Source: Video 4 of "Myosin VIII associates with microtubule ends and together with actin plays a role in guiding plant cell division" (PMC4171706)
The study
The authors use genetics and live-cell imaging in the moss Physcomitrella patens, and imaging in tobacco BY-2 cultured cells, to ask what class VIII myosins (motor proteins that use actin filaments) and actin do in plant cell division.

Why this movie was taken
To look at a moss myosin VIII in a seed plant cell. A BY-2 line was stably transformed with moss Myo8A fused to three copies of monomeric enhanced GFP (Myo8A-GFP). The text treats this view as the interphase counterpart of the moss imaging. No drug treatment is mentioned. Single greyscale panel; the bright signal is Myo8A-GFP, with no second marker. Imaged by variable angle epifluorescence microscopy (VAEM), used here to view the cell cortex. Acquired at 11.3 frames per second (about 0.09 s apart) and played at the same rate; 122 frames, printed clock 0 to 10 s. Scale bar 5 µm.

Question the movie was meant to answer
How is Myo8A-GFP distributed at the cortex of a BY-2 cell, and does this distribution change over several seconds?

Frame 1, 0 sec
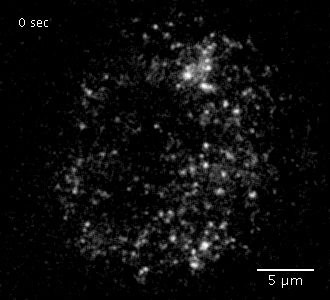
The thin layer of cytoplasm beneath the plasma membrane of a tobacco BY-2 cell, the cortex, carries a foreign motor here: moss Myo8A fused to three GFPs. Myosin VIII dimers are thought to bind actin filaments through their heads, while their tails probably attach to membrane or other cargo. In other plants, class VIII myosins have been found at the plasma membrane, plasmodesmata, endosomes and the ER, and they are generally considered slow motors suited to tethering or tension rather than to driving fast streaming. In moss, the study follows myosin VIII in division. This interphase view asks how the motor occupies the cortex of a seed plant cell, and whether its sites persist, move or turn over within seconds.

At the start, Myo8A-GFP is concentrated in many small, separate puncta over a faint, patchy haze, with no continuous filaments outlined. The puncta differ widely in brightness, so they probably hold different numbers of motors, although depth in the shallow illumination also matters. They are unevenly spread, crowded in one bright cluster near one edge and across one side of the cell, and sparse in between, where the cortex may simply lie out of reach. Without an actin or membrane marker, their anchorage is unknown, and one frame cannot show whether they move.

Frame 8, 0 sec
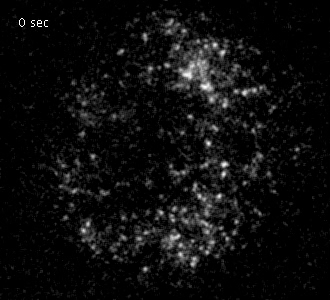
The cortical Myo8A-GFP population is already sorting into sites that hold, sites that turn over and at least one punctum that travels, all within about 0.6 s. The dense cluster near the cell edge keeps its place and its brightest puncta, and a lone punctum midway along the crowded side stays within a few tenths of a micrometre. On the sparser side, by contrast, one punctum slides toward the cell margin in a nearly straight line, covering more than half a micrometre at about 1 µm/s. It probably walks along an actin filament or rides on cargo moved by the tobacco cell's own myosins.

Elsewhere, one of the brightest puncta in the lower crowded region lasts only the first few frames, then fades, while a close pair becomes prominent higher on that side. Such loss and gain probably reflects motors binding and releasing, or their cargo moving into and out of the shallow illumination.

A short row of puncta, roughly 2–3 µm long, also forms beside the cluster and persists over several frames. Motors spaced along a cortical actin filament could produce it, but that remains a guess without an actin marker.

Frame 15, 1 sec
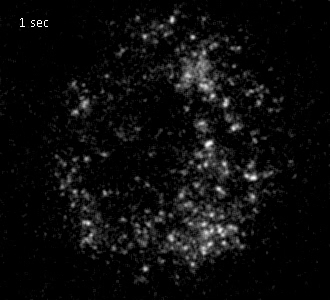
Myo8A-GFP is exchanging at some cortical sites, staying put at others and travelling at one, so holding a position and holding a constant amount of motor look like separate properties. The lone punctum midway along the crowded side stays put but dims, then recovers to become one of the brightest sites. That fits motors joining an anchored site, although a small shift toward the membrane would also brighten it. The close pair below it fades. Farther toward the cell margin, a diffuse patch gives way within a few frames to a bright punctum that persists, probably through local gathering of motors or arrival of cargo.

The punctum on the sparser side continues toward the margin along the same straight path, at a little under 1 µm/s, without losing brightness. One spot keeping its identity over more than a micrometre argues for transport there, not for one site fading as its neighbour fills.

The row beside the edge cluster breaks into scattered puncta after about half a second, and a similar chain in the lower crowded region lasts only a few frames. If these rows mark actin, either motor occupancy is brief or the filaments themselves move or leave the illuminated layer. The edge cluster keeps its place, but its puncta become less distinct.

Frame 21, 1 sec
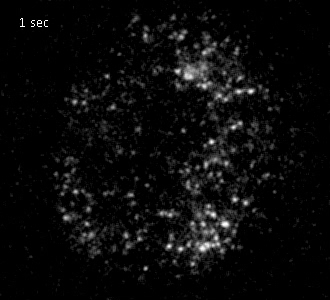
Myo8A-GFP keeps turning over within anchored neighbourhoods while other puncta move through them. The lone punctum midway along the crowded side elongates, then resolves into two touching puncta. The original one dims and its neighbour remains, with a net shift of only a fraction of a micrometre toward the margin. Motors unbinding at one site while adjacent motors stay bound would explain this, although a short step along a track or two overlapping cargoes drifting apart would look similar.

On the sparser side, the travelling punctum reaches a slower one near the margin and dims there, after about 1.5 µm of straight movement since the start. It may have released from its track, joined the slower site or left the illuminated layer.

The bright punctum nearer the margin of the crowded side splits and is lost within about half a second, so its persistence was brief. By contrast, an isolated punctum at the lower cell edge holds its place throughout, and one in the lower crowded region brightens with little movement.

A row along the bottom of that region lasts most of the interval, and another forms again beside the edge cluster, which regains a bright focus. Their recurrence is compatible with motors reoccupying cortical actin tracks, but without an actin marker this remains a guess.

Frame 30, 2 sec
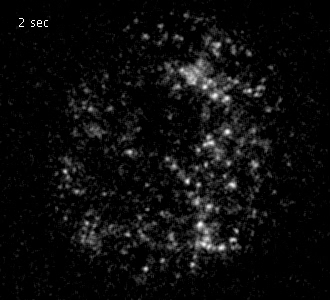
Myo8A-GFP is now lighting up longer linear arrays, while several of its anchored sites persist. From the inner side of the crowded region, a short rod-like pair of puncta appears about halfway through the interval. Within a few tenths of a second it becomes a slanting row, adding puncta farther into the cell and leading down to the lower crowded region. About 2 µm of line fills in one or two frames, too fast for motors walking at the roughly 1 µm/s of the puncta already seen to travel. Motors binding along an existing cortical actin filament would fit, as would a filament or membrane strand moving into the illuminated layer.

Once the row has formed, one punctum near its lower part sets off toward the edge cluster at about 1 µm/s. Sudden filling and travel therefore occur close together, as expected if the line is a track.

The site of the former lone punctum briefly joins a short chain of four puncta, which changes shape but keeps roughly its place. Another row forms along the inner edge of the edge cluster.

Turnover continues alongside this: two neighbouring puncta near the margin and the brightest punctum below them are lost. The isolated lower-edge punctum has not moved, so a firmly held minority coexists with moving and exchanging motors.

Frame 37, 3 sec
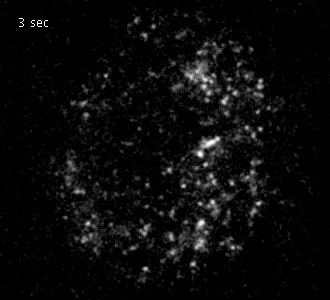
Myo8A-GFP now forms a continuous short rod where the chain at the former lone punctum's site had been, the clearest sign so far of motors gathering along a linear support. The chain first contracts to a bright focus with a second one just inward. Over about the last 0.3 s, the outer focus lengthens toward the cell margin and brightens, while the inner one stays nearly still. Faint lines continue roughly in line with the rod, first marginward and then also inward. Motors binding along an actin filament or bundle would fit, and the anchored site may lie on that track. A membrane tubule, or a strand moving closer to the plasma membrane, could look the same.

The slanting row breaks up partly because its puncta travel apart. The innermost slides farther into the cell at about 1 µm/s, while another keeps moving toward the edge cluster. Opposite directions at similar speeds favour movement along separate tracks over a sideways drift of the cortex. A further punctum creeps along the cell margin beyond the edge cluster, away from it.

The edge cluster's marginward arm disperses. Its core, the isolated lower-edge punctum and a bright site in the lower crowded region remain, again pairing lasting sites with rapidly changing arrays.

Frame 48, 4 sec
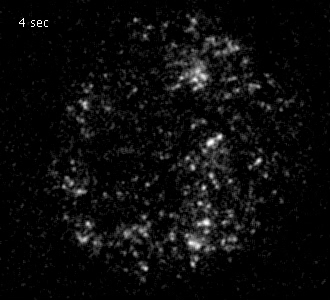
Myo8A-GFP can hold a linear site for most of a second, so linear occupancy is not always brief. The rod at the former lone punctum's site keeps its slant and its inner part keeps its place while its internal pattern changes. It first shortens to its marginward part, leaving the inner focus separate. That focus then fades, while signal reappears along the gap next to the rod. The rod evens out and thins, then ends as two unequal puncta, because its outer end draws away toward the margin along the rod's own axis by a few tenths of a micrometre, at just under 1 µm/s.

The rod thus combines a lasting support with movement along it: part of the motor pool stays while one punctum advances. The support is probably an actin filament or bundle, although a membrane tubule extending along its length remains possible.

A second short rod gathers in the lower crowded region, beneath a bright site that barely moves. A chain between this region and the upper rod is fleeting. The edge cluster loses many discrete puncta on its inner flank, but its core persists, as does the isolated lower-edge punctum.

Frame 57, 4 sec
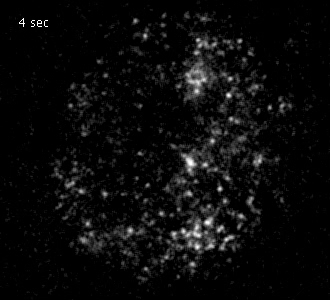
Myo8A-GFP is assembling a new bright site just as it leaves an old one. Inward of and below the rod, a diffuse patch condenses within about 0.2 s into a bright focus with smaller satellites. These become two touching foci and then one elongated body. The rod shortens and briefly brightens, then fades to a weak punctum near its old place. Both sites are bright together for several frames, so the new one is not the rod carried across. Local recruitment or clustering of motors would explain the gain, and release the loss, although cargo rising into and sinking out of the illuminated layer would look the same.

In the lower crowded region, the short rod disperses. A longer row then appears along the bottom and within about 0.3 s breaks into scattered puncta, while the bright site above it stays nearly in place. The edge cluster also holds its position as its internal puncta rearrange. The rod's own loss shows that even a linear site lasting over a second is temporary.

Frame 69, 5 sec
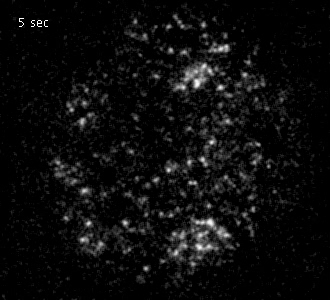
Myo8A-GFP both passes between neighbouring sites and travels between distant ones. The elongated body from the last note dims and resolves into small foci as a separate focus brightens beside it, toward the crowded margin, at a site that has held a weaker punctum through much of the movie so far. Both are occupied for several frames. The first then fades, while the second lengthens into a short rod lasting roughly 0.2 s before ending as weaker puncta. Local exchange fits this better than one moving cargo. A punctum just above, near the earlier rod's old place, hardly moves throughout.

Lower on the same side, however, a punctum leaves the upper edge of the lower crowded region and moves more than a micrometre toward the edge cluster in just over a second, on a straight path. Motors walking on actin, or cargo drawn along it, would explain such a run.

On the opposite, sparser side, a row of puncta forms, then its lower end brightens and slides down the row's line at roughly 0.7 µm/s, so the row probably follows a track.

The lower crowded region and edge cluster hold their places while their internal patterns change, and the isolated lower-edge punctum stays put.

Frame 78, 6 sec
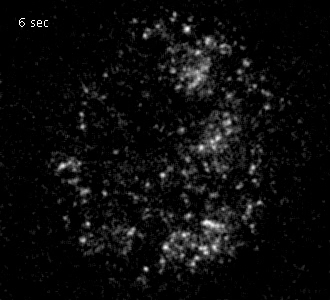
Myo8A-GFP now fills its longest linear array so far, about 7 µm, and a punctum moves along it, strengthening the case for an extended track. Within about 0.2 s, a slanting row links the inner part of the crowded side to the former rod's neighbourhood, passing through or near several puncta already present, with a fainter parallel streak marginward. Walking at about 1 µm/s could not spread motors that far so quickly. Motors binding along an existing actin bundle would fit, as would a bundle or membrane strand coming closer to the plasma membrane; the haze that develops around it makes the second hard to dismiss.

As the inner half breaks up, its innermost punctum runs inward along the array's line at a little over 1 µm/s and stops at a stationary punctum that was there before. Meanwhile, the marginward half shortens to a few aligned puncta. A line that both fills at once and carries a punctum to a fixed site is easiest to explain as actin, though no actin marker confirms it.

In the lower crowded region, puncta near the long-lived bright site consolidate into a bright rod that stays put for several frames and then gains a slanting tail, probably by local recruitment. The edge cluster becomes broader and hazier but keeps its place, as does the isolated lower-edge punctum.

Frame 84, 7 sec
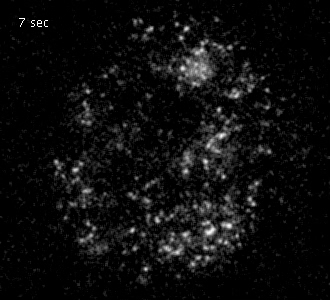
Myo8A-GFP gathers again along the marginward half of the former long array, strengthening the idea that motors reoccupy a lasting linear support. Over about 0.3 s, its aligned puncta sharpen into a straight, beaded line reaching toward the margin, while the surrounding haze thins. The line both fills and moves: at least two of its beads slide a few tenths of a micrometre toward the margin, at roughly 0.6–0.9 µm/s, while the gaps between beads also gain signal. Motors walking along a bundle while others bind to it would fit; a bundle settling closer to the membrane could add to the brightening. The line then changes within about a tenth of a second: its outer part fades and its inner end becomes a hook with a second short arm. The support may have bent, or motors may have bound a crossing filament.

In the lower crowded region, the bright rod thickens, then divides into separate foci that rearrange locally, so its motors disperse without the region emptying. The edge cluster tightens into a compact, hazy core as a curved row forms along its marginward side and then weakens. The isolated lower-edge punctum still holds.

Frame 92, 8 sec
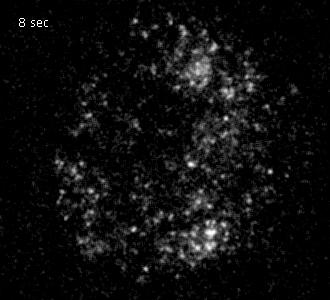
Myo8A-GFP has largely left the track-like site it had been reoccupying. The hook opens into loose foci and is gone within about 0.3 s, along with the inward patch beside it, leaving only separate puncta. A spaced series of puncta then briefly runs from the edge cluster's flank into this area. Diffuse haze returns over the last few frames, and one bright punctum sharpens near the lost patch. Motor release and rebinding could explain this, but because haze and puncta rise and fall over the same area, cytoplasm or a strand shifting in depth now deserves more weight.

In the lower crowded region, scattered foci condense within about 0.2 s into a few stacked bright ones, and the main one persists near the old bright site as the inward row weakens, probably through local clustering. The edge cluster keeps its core while a short line beside it comes and goes. The isolated lower-edge punctum and another further inward barely move, so the whole cortex is not shifting sideways.

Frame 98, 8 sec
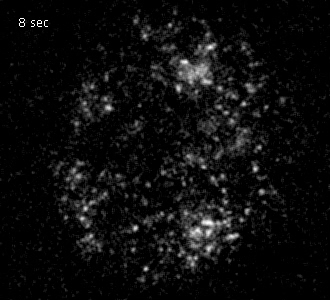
Myo8A-GFP leaves one focal site while the surrounding cytoplasm keeps its diffuse signal, so local release again becomes a serious alternative to a simple shift in depth. The bright punctum beside the lost patch stays nearly still as the haze above it thins and small satellites appear around it. It then fades over about 0.2 s into weak foci, although faint haze remains there. Motors unbinding would fit, but a small cargo leaving the illuminated layer would too. Farther marginward, a diffuse patch gathers and spreads without resolving into puncta; this could be loosely held motors or a cytoplasmic strand nearing the membrane.

In the lower crowded region, the stacked foci open into a broader mesh. One focus on its marginward side brightens, then disperses, and a short rod forms just below, probably by local recruitment. The edge cluster's core holds as a slanting row along its flank comes and goes. The isolated lower-edge punctum and its inward neighbour still hold, so stable anchorage persists amid this exchange.

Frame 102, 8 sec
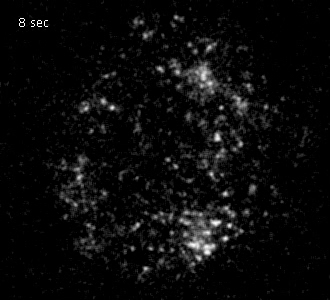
Myo8A-GFP briefly marks out a thin, straight track between the crowded side and the lower crowded region, one of the cleanest filament-like arrays so far. It appears within one frame, running from a hazy patch toward a separate punctum, then breaks into beads and is gone after roughly 0.3 s. The punctum beyond its end stays put throughout. Abrupt appearance all along the line does not fit slow motors walking outward; motors binding along a cortical actin filament would, as would a filament or tubule entering the illuminated layer.

Higher on the crowded side, a focus brightens progressively in place, probably by local recruitment, while the diffuse patch marginward of it disperses. In the lower crowded region, the bright bar extends marginward as its inner end fades, so its centre shifts without the whole bar being carried along. A slanting row extends from the edge cluster's flank and partly remains. The isolated lower-edge punctum holds, but its inward neighbour stretches into a short rod and dims, so its occupancy changes even though its position is fixed.

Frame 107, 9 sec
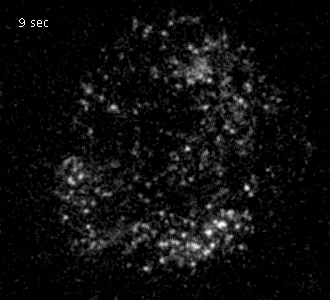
Myo8A-GFP now extends along a faint slanting band between the sparser side of the cell and the lower crowded region. It develops over the last few frames, as a smear with short streaks and aligned puncta rather than as one travelling spot. Motors scattered along an actin bundle would fit, but the diffuse signal makes a cytoplasmic strand nearing the membrane at least as likely.

In the lower crowded region, haze thins while foci separate. The bright bar holds its place for most of the interval, then shifts slightly marginward, while the focus below it stays fixed. This favours motors redistributing among local sites over the whole region moving.

On the crowded side, a row forms through the brightened focus and is gone within about 0.2 s. The focus outlasts it, then fades amid spreading haze. Marginward, a diffuse patch sharpens into a bright punctum, probably by local gathering of motors. The edge cluster's core becomes dimmer and broader, but the isolated lower-edge punctum still holds.

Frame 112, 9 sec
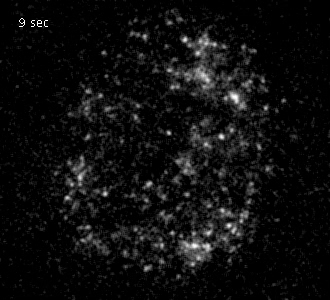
Myo8A-GFP withdraws from one linear array and gathers at new ones, so the balance between dispersed and concentrated motor shifts locally. The slanting band toward the sparser side loses its linear form within about 0.1 s, too fast to distinguish motor release from a strand leaving the illuminated layer. A row of puncta then links the edge cluster to the crowded side, and over the next 0.2 s signal concentrates in one bright focus on it, probably through local recruitment or clustering.

In the lower crowded region, the bright bar dims almost in place while a focus inward and below stays bright within a compact, hazy patch. Motors redistributing among fixed sites fits this better than the bar travelling.

Inward, a small focus curves and then straightens into a short rod without moving far; a flexing filament or a membrane tubule could do this. The edge cluster grows an arched arm that ends as separate foci. The isolated lower-edge punctum still holds.

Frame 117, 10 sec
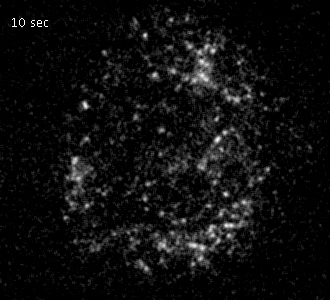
Myo8A-GFP lights up another curved linear array on the crowded side, this time around a site that was already occupied. One punctum there stays bright through most of the interval. A second focus appears inward and below it, and within about 0.1 s faint signal joins the two into a slanting line with a bent upper end. Filling between sites that barely move fits motors binding along a curved actin filament better than motors walking in from one end, though a filament or tubule entering the illuminated layer could look the same.

On the sparser side, transport is plain. One punctum runs toward the margin at about 1 µm/s while another approaches from the margin, and the two meet in a single bright focus. Bright sites can therefore arise by puncta arriving and merging, not only by motors binding in place.

A compact hazy patch inward of the crowded side disperses without leaving a bright punctum, so loosely held motor or a cytoplasmic strand probably left that spot. The focus beside the edge cluster gives way to a short arc of weaker puncta. In the lower crowded region, a bright bar persists as marginward foci form short rods. The isolated lower-edge punctum gains a neighbouring focus and elongates, so even this stable site can change its occupancy.

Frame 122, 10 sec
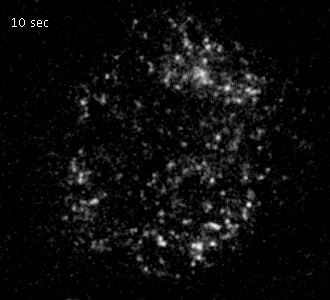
Myo8A-GFP leaves the curved array on the crowded side faster than it leaves the site the array ran through. The line dissolves within about 0.1 s, while one bright focus stays, pairs with a touching neighbour, and dims only in the last frame. Motors releasing along a filament while a better-anchored group holds on would fit, as would the filament leaving the illuminated layer.

In the lower crowded region, a short bar brightens, then breaks up as a second bar gains signal more than a micrometre inward. The gap is crossed too fast for the walking speeds seen here, so a local exchange is likelier than one bar moving, but their brief overlap cannot prove it because neighbouring frames share signal. The edge cluster keeps its core while puncta fill in on both flanks. The lower-edge site dims modestly and loses its satellites, yet a punctum is still there in the last frame, as it has been in every frame.

Over ten seconds, three behaviours coexist: sites held in place throughout, puncta that run for one or two micrometres, and motors that come and go within tenths of a second. Whether actin sets this pattern remains untested here.

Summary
Moss Myo8A-GFP shows three behaviours at the cortex of this tobacco cell. First, some puncta are anchored: more than a dozen sites, spread over the cell and including the sparse middle, stay within about 0.1 µm and are occupied in at least nine-tenths of frames from 0 to 10 s. The lower-edge punctum is there throughout. Second, some puncta travel. Over fifty straight runs of 0.7–1.7 µm occur, mostly at 0.5–1.2 µm/s (median about 0.8), for example toward the margin on the sparser side at 0–1.5 s, inward along the long array at 6 s and again on the sparser side near 10 s. Third, most other puncta last only tenths of a second. Whole lines also light up within 0.1–0.2 s (2, 6 and 8 s), too fast for motors walking at these speeds, so binding along existing filaments, or filaments entering the illuminated layer, is likelier there. Heads on actin and tails on membrane could produce both anchored and moving pools: the myosin VIII tail alone holds relatively stable positions in the plasma membrane (PMC8750215).

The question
Myo8A-GFP lies mainly in discrete cortical puncta over a faint haze, with short-lived linear arrays. The distribution does change. Its coarse pattern persists, as the edge cluster and lower crowded region show at 0, 6 and 10 s, and fixed sites hold, but most puncta turn over within a second and a minority move in straight lines. Summed over ten seconds, the positions visited outline a network of lines as well as the fixed spots, as expected if motors repeatedly use a shared set of tracks.

The movie answers the descriptive question well for this one cell. It does not show the tracks: there is no actin marker and no drug treatment. In the study's moss movies, Myo8A-GFP lies in beads along Lifeact-marked bundles and puncta remain after latrunculin B, so actin tracks are a reasonable inference here.

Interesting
1. The fixed sites could be plasmodesmata or membrane anchors. I am sure of their positions, unsure of their identity. Test with callose or PDLP (plasmodesmal protein) markers and FRAP (bleaching recovery).

2. Runs near 1 µm/s are brisk for a myosin class thought to maintain tension rather than power rapid movement (PMC8750215), yet well below the 5–7 µm/s of tobacco myosin XI (PMC3437519). Puncta may walk, or ride on cargo or filaments moved by the host's motors. Several puncta follow one another in the same direction along the margin beyond the edge cluster (about 1–8 s), as on a polar track. I am confident of the movement, not of its motor. Test with Lifeact, latrunculin and an actin-binding-deficient Myo8A.

3. Handover between adjacent sites (4–5 s) suggests local retention or exchange, but puncta that meet and merge (10 s) or shift in depth can mimic it. I hold this with low confidence. Test with ER and plasma-membrane markers, single-particle tracking and a tail-only construct.

